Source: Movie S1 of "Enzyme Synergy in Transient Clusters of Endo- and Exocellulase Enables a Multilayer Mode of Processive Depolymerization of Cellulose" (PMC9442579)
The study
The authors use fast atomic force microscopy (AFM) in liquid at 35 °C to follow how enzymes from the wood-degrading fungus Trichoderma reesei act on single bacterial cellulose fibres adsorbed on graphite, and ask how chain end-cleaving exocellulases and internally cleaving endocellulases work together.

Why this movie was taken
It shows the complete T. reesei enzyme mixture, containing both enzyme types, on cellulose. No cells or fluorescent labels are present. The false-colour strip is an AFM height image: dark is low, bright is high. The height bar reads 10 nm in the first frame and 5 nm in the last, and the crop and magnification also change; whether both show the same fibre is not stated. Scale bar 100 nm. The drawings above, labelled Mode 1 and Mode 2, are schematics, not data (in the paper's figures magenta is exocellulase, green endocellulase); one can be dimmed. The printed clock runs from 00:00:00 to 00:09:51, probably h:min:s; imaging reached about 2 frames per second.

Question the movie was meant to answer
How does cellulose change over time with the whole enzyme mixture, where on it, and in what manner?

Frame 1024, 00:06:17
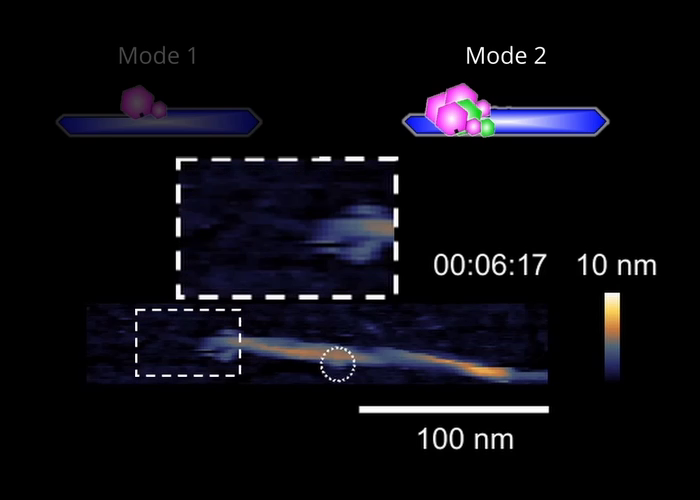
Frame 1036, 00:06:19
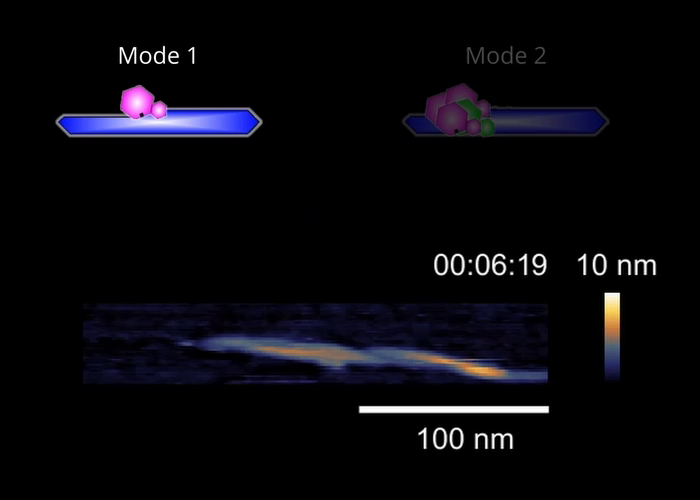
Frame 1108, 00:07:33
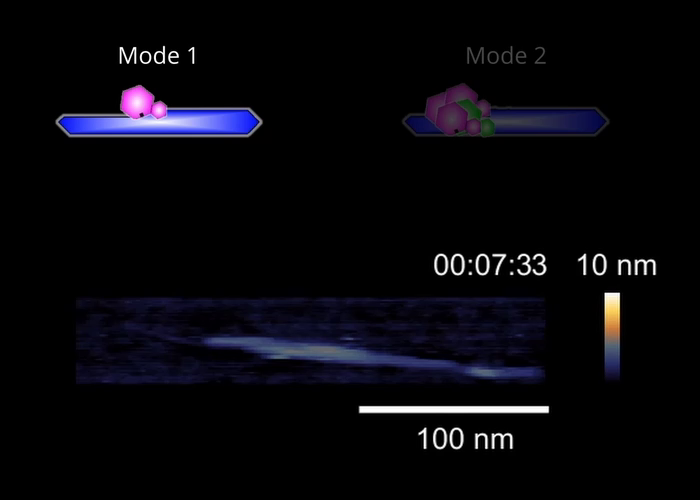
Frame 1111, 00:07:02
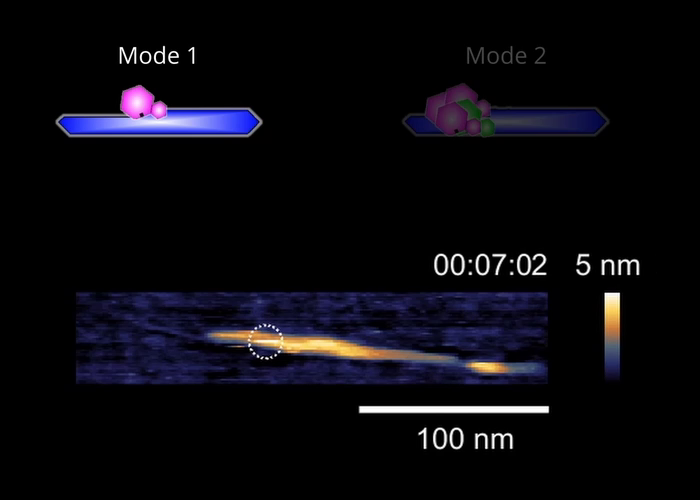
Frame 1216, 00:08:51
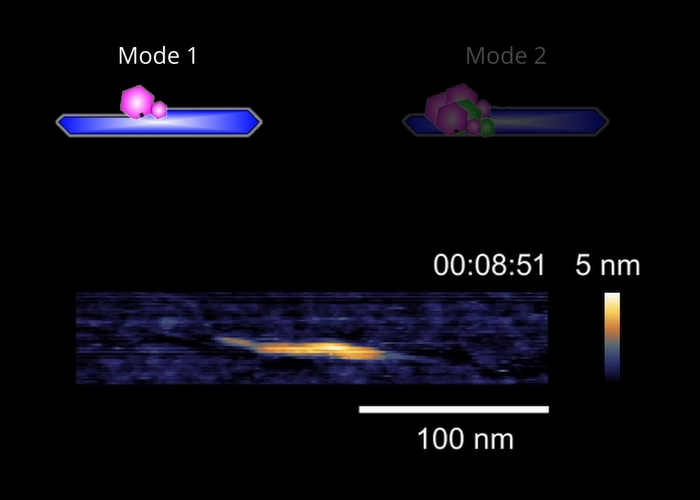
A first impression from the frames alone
A partial-depth edge, several layers tall, spreads along the fibre at single-enzyme pace, fitting neither schematic. Seen: between about 7:09 and 7:21 a low stretch spreads leftward by roughly 35 nm. Its edge is about 2 nm tall and it leaves a continuous strip of 2-3 nm that does not reach graphite. Mode 1 predicts a loss of one thin layer and Mode 2 a deep cut. Established: 3-7 nm per second is reported for moving Cel7A in other work cited in the notes. Inference: a rank of exocellulases side by side may strip a multi-layer terrace and stop at a layer boundary. The authors label this stretch Mode 1, so an intermediate mode may be hidden in it. Peeling of a loosened strand would look similar.

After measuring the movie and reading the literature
Top cellulose strand stripped fast, lower strand remains
In one event lasting about 12 seconds, the upper part of a cellulose fibre was lost along about 40 nm while a thin strand stayed underneath; this is most simply read as the paper's own fast multi-layer degradation in a stretch labelled as slow thinning, although a loosened strand coming off was not ruled out.

The decisive tests could not be run: tracking the edge in every 1 s scan, and looking for enzymes in the amplitude channel. What follows rests on one event on one fibre, seen about every 3 s.

A stretch of the fibre does lose its upper part quickly. Between about 7:06 and 7:21 the segment between the right-hand lump and the old dip falls from 4.9 to 2.8 nm and its cross-section from 32 to 12.5 nm2. Loss begins at a notch beside the lump and ends at the left: half-loss lies at x=444 at 7:09, 436 at 7:12 and about 373 at 7:19, or 38 nm in 10 s. A strip of 2.5-3 nm persists, and its height agrees across the change of colour bar.

Several measurements weaken the first reader's picture. A moving edge clearly beats uniform sinking in only 2 of 5 event scans. At 7:15 the fitted edge does not advance, and at 7:19 the fit fails; the authors' circles cover part of both. The front is a 25-30 nm ramp whose contrast falls from about 2 to 1.2 nm, so a constant step is not shown. Other parts of the fibre also drop, leaving a local loss of 1.5-1.8 nm, just under the smallest fibril height given in the SI (2-4 nm).

The claim that this fits neither schematic does not hold. The paper's Mode 2 removes a whole microfibril; in a fibre holding two, one would remain. Its clusters run 40 nm on average at up to about 4 nm/s, so this event is at the fast end of a known range. In the one Movie S2 sequence measured, attributed by the authors to clusters, the ridge falls from 7-9 nm to 2-3.4 nm and also leaves a strip. The same group earlier described directed ablation of single surface fibrils.

What is left as new is small: an unmarked event under the Mode 1 label, with no cluster seen, only faint protrusions near the old dip. The cause is untested. I favour a Mode 2-type removal of one fibril (55%). Peeling or tip removal of a loosened strand remains open (28%); the SI reports tip removal in Movie S3. An exocellulase-only rank is less likely, because the paper reports no rapid steps with Cel7A alone, but my Movie S4 check could not decide it: early after Cel7B addition, large drops were no more common than with Cel7A alone.

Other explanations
1. Peeling or tip-assisted loss of a loosened strand (about 28%). For: protruding material at the old dip at 1084-1090 and streaks near the notch at 1081; irregular edge positions; the SI reports tip removal of destabilised fibre in Movie S3. Against: the right end goes before the left over about 12 s; no intact strand seen elsewhere. Not excluded at 3 s sampling.

2. A rank of exocellulases alone stripping a multi-layer terrace (about 8%). For: speed near the single-Cel7A range. Against: the paper reports no rapid steps with Cel7A alone. My S4 test does not decide: drops over 1.5 nm are 0.5% and 0.4% of positions with Cel7A, 0.3% early after Cel7B (no rise), 3.5% later; splices and shifts contaminate all of them.

3. Ordinary single-layer thinning by many enzymes (about 5%). Against: about 60% of local cross-section lost within about 12 s.

4. Height offset or scale artefact as the whole cause (about 4%). It may account for about 0.5-1 nm; a local loss of 1.5-1.8 nm remains.

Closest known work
PMC9442579 (source, opened) is nearest: same process, run length and speed range. What is left as new is only that this single event is unmarked and lies under the Mode 1 label.

PMC8576811 (opened, passages): same group; T. reesei cellulases remove single surface fibrils directionally, often from internal defects, leaving the inner fibre largely intact. Same outcome; no seconds-scale front in the passages read.

PMC4828794 (opened, passages): CBH I peels microfibrils, one or more layers, from cracks in pretreated cellulose; larger (11-24 nm peaks) and slower (tens of minutes).

PMC13010264 (opened, passages): layer-by-layer ablation slows at a stiffer fibril core; a possible reason for a residual strip, on bundles and a longer timescale.

PMC8390518, PMC5815216, PMC10824242: search results only, not opened.

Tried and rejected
- Treating the whole drop as local: other parts fell too, so the local step was reduced.
- First S2 height map was contaminated by the amplitude strip; repeated with a tighter crop.
- Volume sums in the a check plot include overlay changes and were not used.
- Matching the event to Fig. 2c: rejected on time spacing and fibre geometry.
- S4 as an exocellulase-only control: inconclusive; the early Cel7B period shows no more drops than Cel7A alone.
- Single-layer thinning as the cause: too fast and deep.
- Not run: front tracking at 1 frame/s; amplitude images of this interval (not in the movie).

